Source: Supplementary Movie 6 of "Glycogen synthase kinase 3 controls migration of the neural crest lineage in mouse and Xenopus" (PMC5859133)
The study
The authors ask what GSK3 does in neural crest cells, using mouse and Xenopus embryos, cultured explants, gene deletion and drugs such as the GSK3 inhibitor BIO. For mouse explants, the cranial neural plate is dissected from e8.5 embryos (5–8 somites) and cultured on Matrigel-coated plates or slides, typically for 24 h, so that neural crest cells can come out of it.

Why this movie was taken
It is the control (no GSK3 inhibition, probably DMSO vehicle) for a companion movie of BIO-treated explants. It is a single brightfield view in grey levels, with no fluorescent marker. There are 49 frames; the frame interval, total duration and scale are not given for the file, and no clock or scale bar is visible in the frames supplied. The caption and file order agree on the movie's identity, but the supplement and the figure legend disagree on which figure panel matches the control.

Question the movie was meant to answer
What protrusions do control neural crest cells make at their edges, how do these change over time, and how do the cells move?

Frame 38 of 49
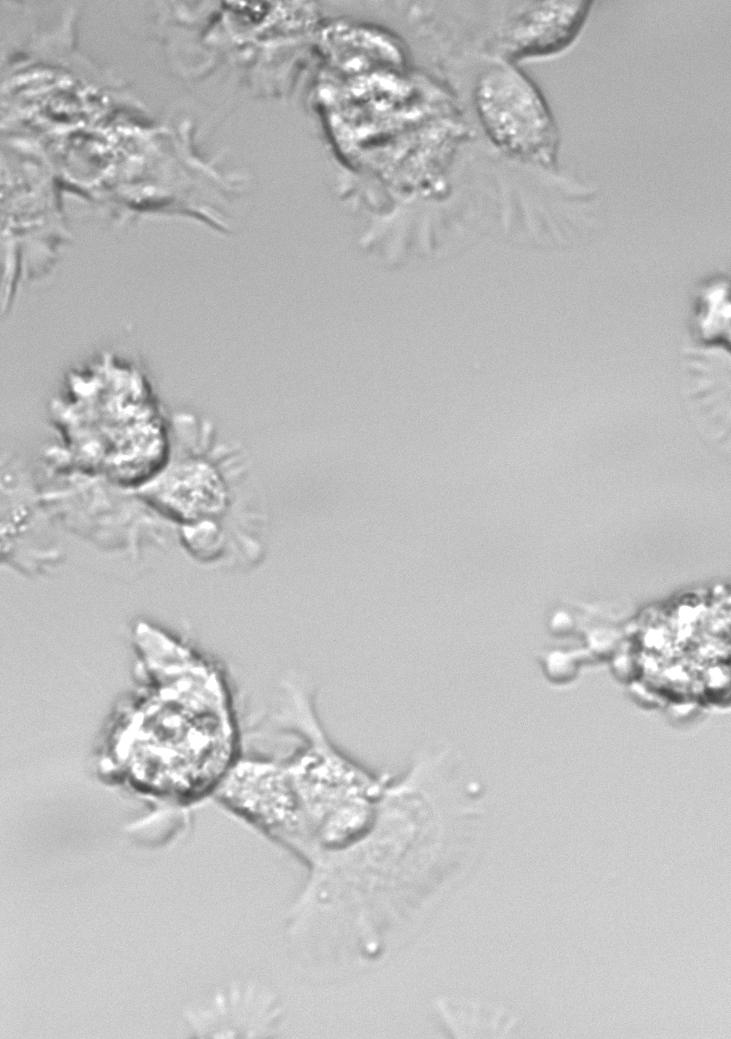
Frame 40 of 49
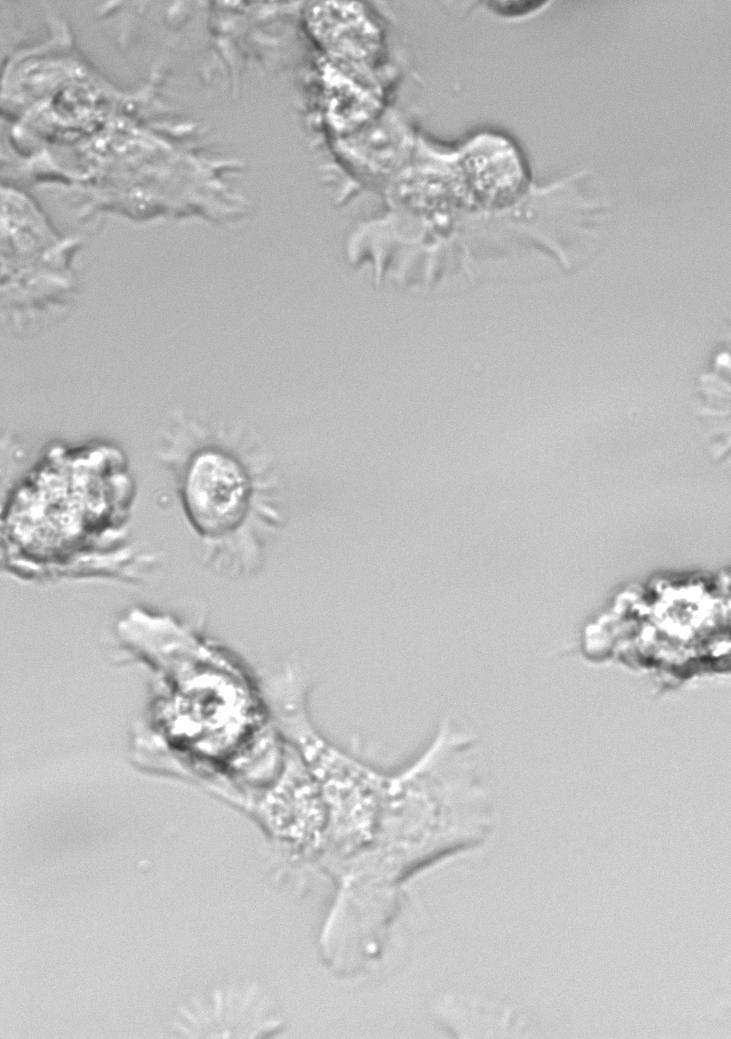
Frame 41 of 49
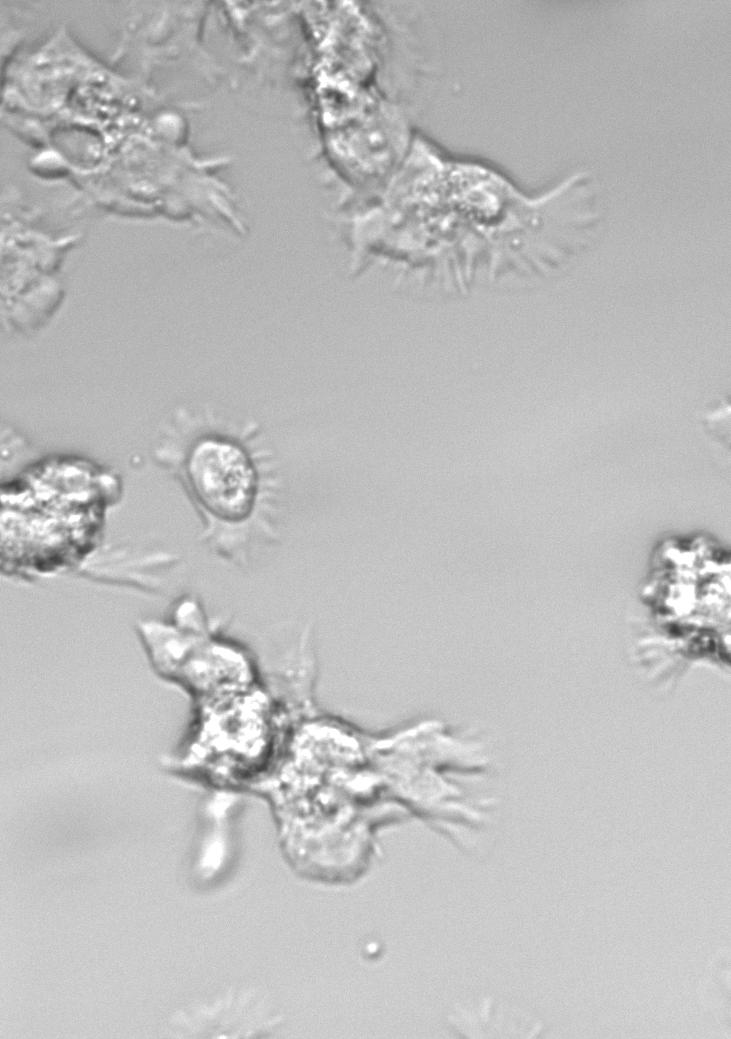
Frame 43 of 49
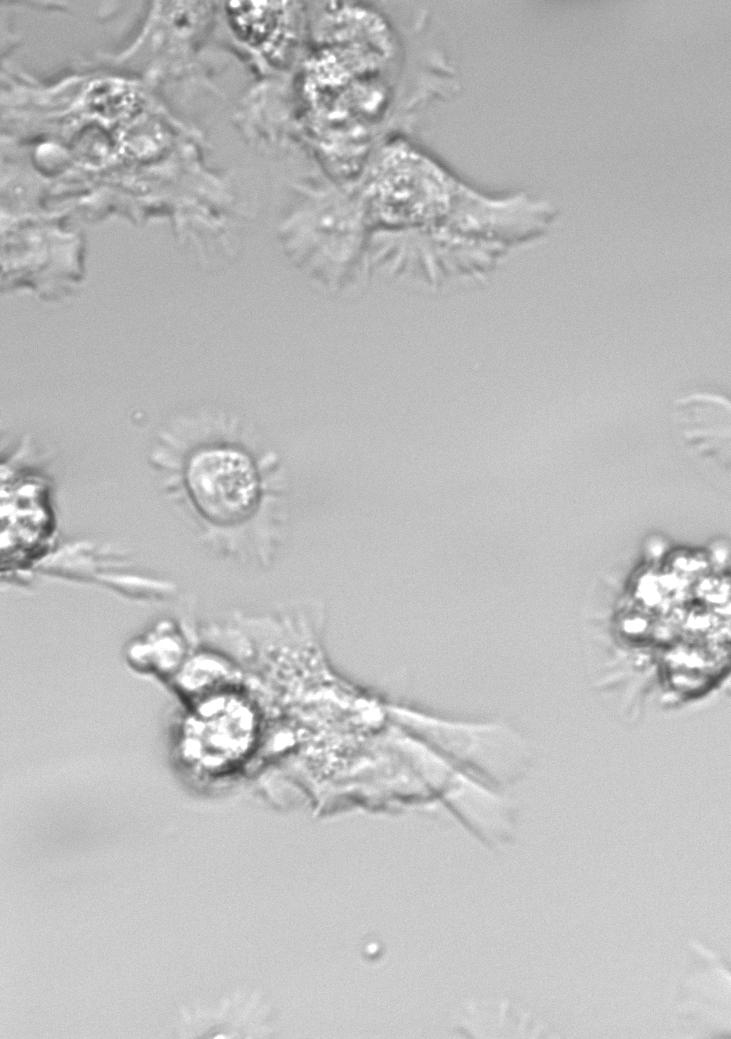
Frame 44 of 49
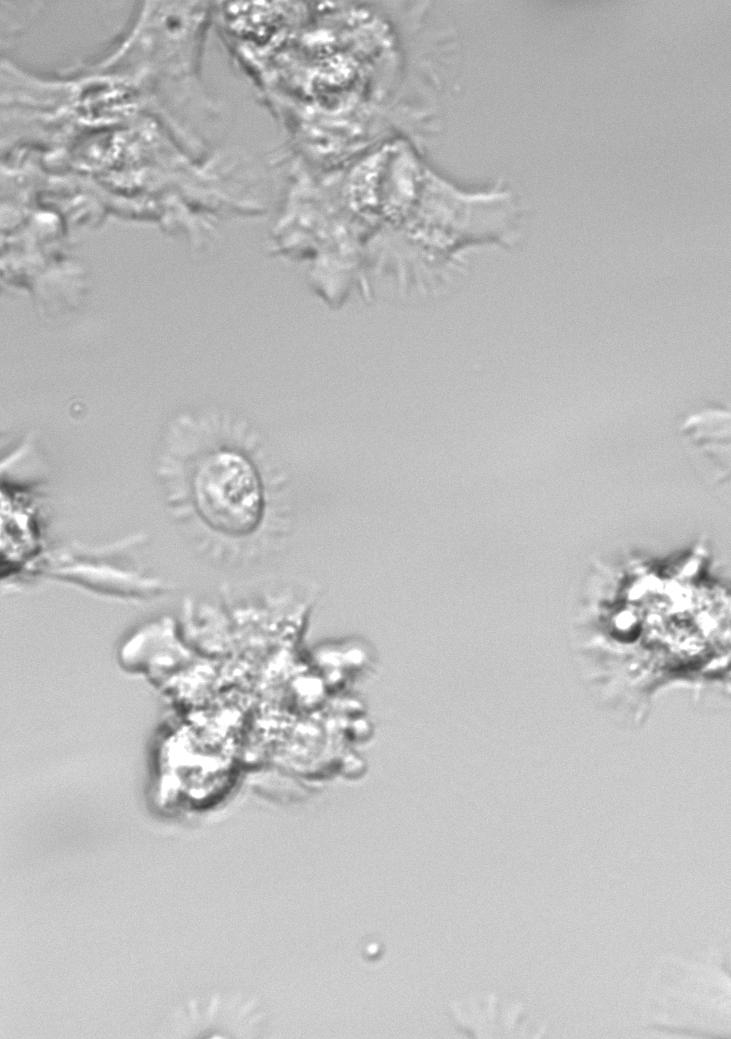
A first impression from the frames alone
An advancing group reverses and gathers back toward a former neighbour. The lower-left group's fan had reached the fixed particle by 38-40. After its front fails at 41 and 44, its bodies retreat well behind that position and end pressed against the middle cell at 49. The middle cell itself leaves until about 44-45 and then returns. Retreat starts before the middle cell's process reaches the group at 46, so a contractile link cannot explain all of it; from 46 to 49 the link shortens while the multicellular group also shifts. Loss of front adhesion could let the mobile group be reeled in. Mutual attraction, known in other neural crest, is another guess.

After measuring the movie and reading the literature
A cell group snaps back, then joins a neighbour
In one event, a small group of mouse neural crest cells lost its spread front while its rear stayed still, and only later moved as a whole to a neighbouring cell, at about the time that cell's arm touched it; what moved it is not known.

What moved this group cannot be settled here: no cutting, force imaging, wider field or finer time steps are available, and one check went against my first reading. The claim that the group's speed doubles when the neighbour's arm touches held in only 16 of 30 analysis settings, so I drop it.

What is seen, in one group, once: neural crest cells spread a fan and crept toward a fixed particle until about frame 42. Then the fan failed. Between 42 and 45 the front fell back about 110 px while the rear moved 4 px; the rear stayed nearly still in 30 of 30 settings. This is recoil onto a stationary rear, with some upward gathering, not travel to the middle cell. From 45 to 49 front and rear moved left together, by 152 and 128 px, again in 30 of 30 settings. The stage did not move.

This corrects the first reader. Whole-body travel does not begin before the arm arrives; it begins in the same interval. Nor is frame 46 the first contact: a thin strand joined the two at 39. The arm then shortened from about 140 px to nothing, and the middle cell's visible edge came forward.

Pull through that arm is the single likeliest driver, at about 0.38, and is untested. Several results speak against it. Of six process contacts I noted by eye, one was followed by gathering; the others separated or left bodies where they were. The first travelling step went up as well as left, partly toward the small cell above, which the group touched and then left. A rod running off the left border at 47 allows an outside pull. Debris began drifting at 46, mainly upward, and some help from flow is possible. Two cells joined early with no arm resolved, so blebbing or crawling is a serious rival. Co-attraction is weak, since the middle cell withdrew while apart.

It repeated in 0 of 2 other movies.

The paper shows stable control fans and dynamic contacts (Figs 3u, 5h, 5k, Supplementary Fig. 5B); the event was not found in those, in Supplementary Fig. 3, in the movie list or in the passages searched. The nearest work opened is Xenopus co-attraction, where leaving cells return, and tension across colliding cells, which ends in separation. What is left as new is small: the order of front recoil and later travel in one mouse event. The finding is largely ordinary.

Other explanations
(a) Active blebbing or crawling toward remaining adhesions, arm incidental: about 0.27. For: strong blebbing; two cells gather at 1-9 with no arm resolved. Against: the rear starts to move only as the arm touches.
(b) Pull or movement along the leftward rod or an off-field cell: about 0.15. For: the rod at 47 lies along the round cell's path. Against: seen in one frame, its end hidden.
(c) Medium flow carrying a loosened group: about 0.08. For: debris drifts at about 140-170 px/frame from 46, cosine with group motion 0.40-0.71. Against: debris goes mainly upward, the group -5 px in y over 46-49 (range -13 to +1).
(d) Co-attraction by a diffusible signal: about 0.07. Against: the middle cell moves away while apart (39-44), and the rear does not move toward it before contact; for: the front recoil and a spike at 43-45 do point that way, so it is not excluded.
(e) Other, including stress or death late in imaging: about 0.05; no viability marker.
Drift, splice and focus jump of the whole field: rejected.

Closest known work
Nearest, opened in passages: PMC3272547. Xenopus neural crest cells that leave a cluster often return, by C3a/C3aR co-attraction. Same: leaving and rejoining. Differs: directed approach before contact, many cells, ligand tested. Left as new: only the order seen once here in mouse, front recoil on a still rear and then whole-group travel from about arm contact.
PMC5988567 (opened, passages): after collision, adhesions near the contact are lost and tension builds across the contact, ending in separation; here the end is gathering, with no force data.
PMC7136076 (opened, passages): related mouse explant protocol; no such event in the matched passages.
PMC4552721, PMC3367809 (abstracts only): cadherin switch decides staying joined or repelling; chains with short-lived filopodial contacts.

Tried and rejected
Drift and splice. Uncut automatic mask merged the cells at 46-49, so hand cuts with three thresholds and 30 varied settings. The automatic middle-cell edge was contaminated by neighbours and was read by eye. Withdrawn: step speed doubles at contact (16 of 30 settings). Rejected: whole-body retreat precedes frame 45 (rear still in 30 of 30). Flow alone disfavoured by direction but not excluded. No time or length units, so px/frame only.

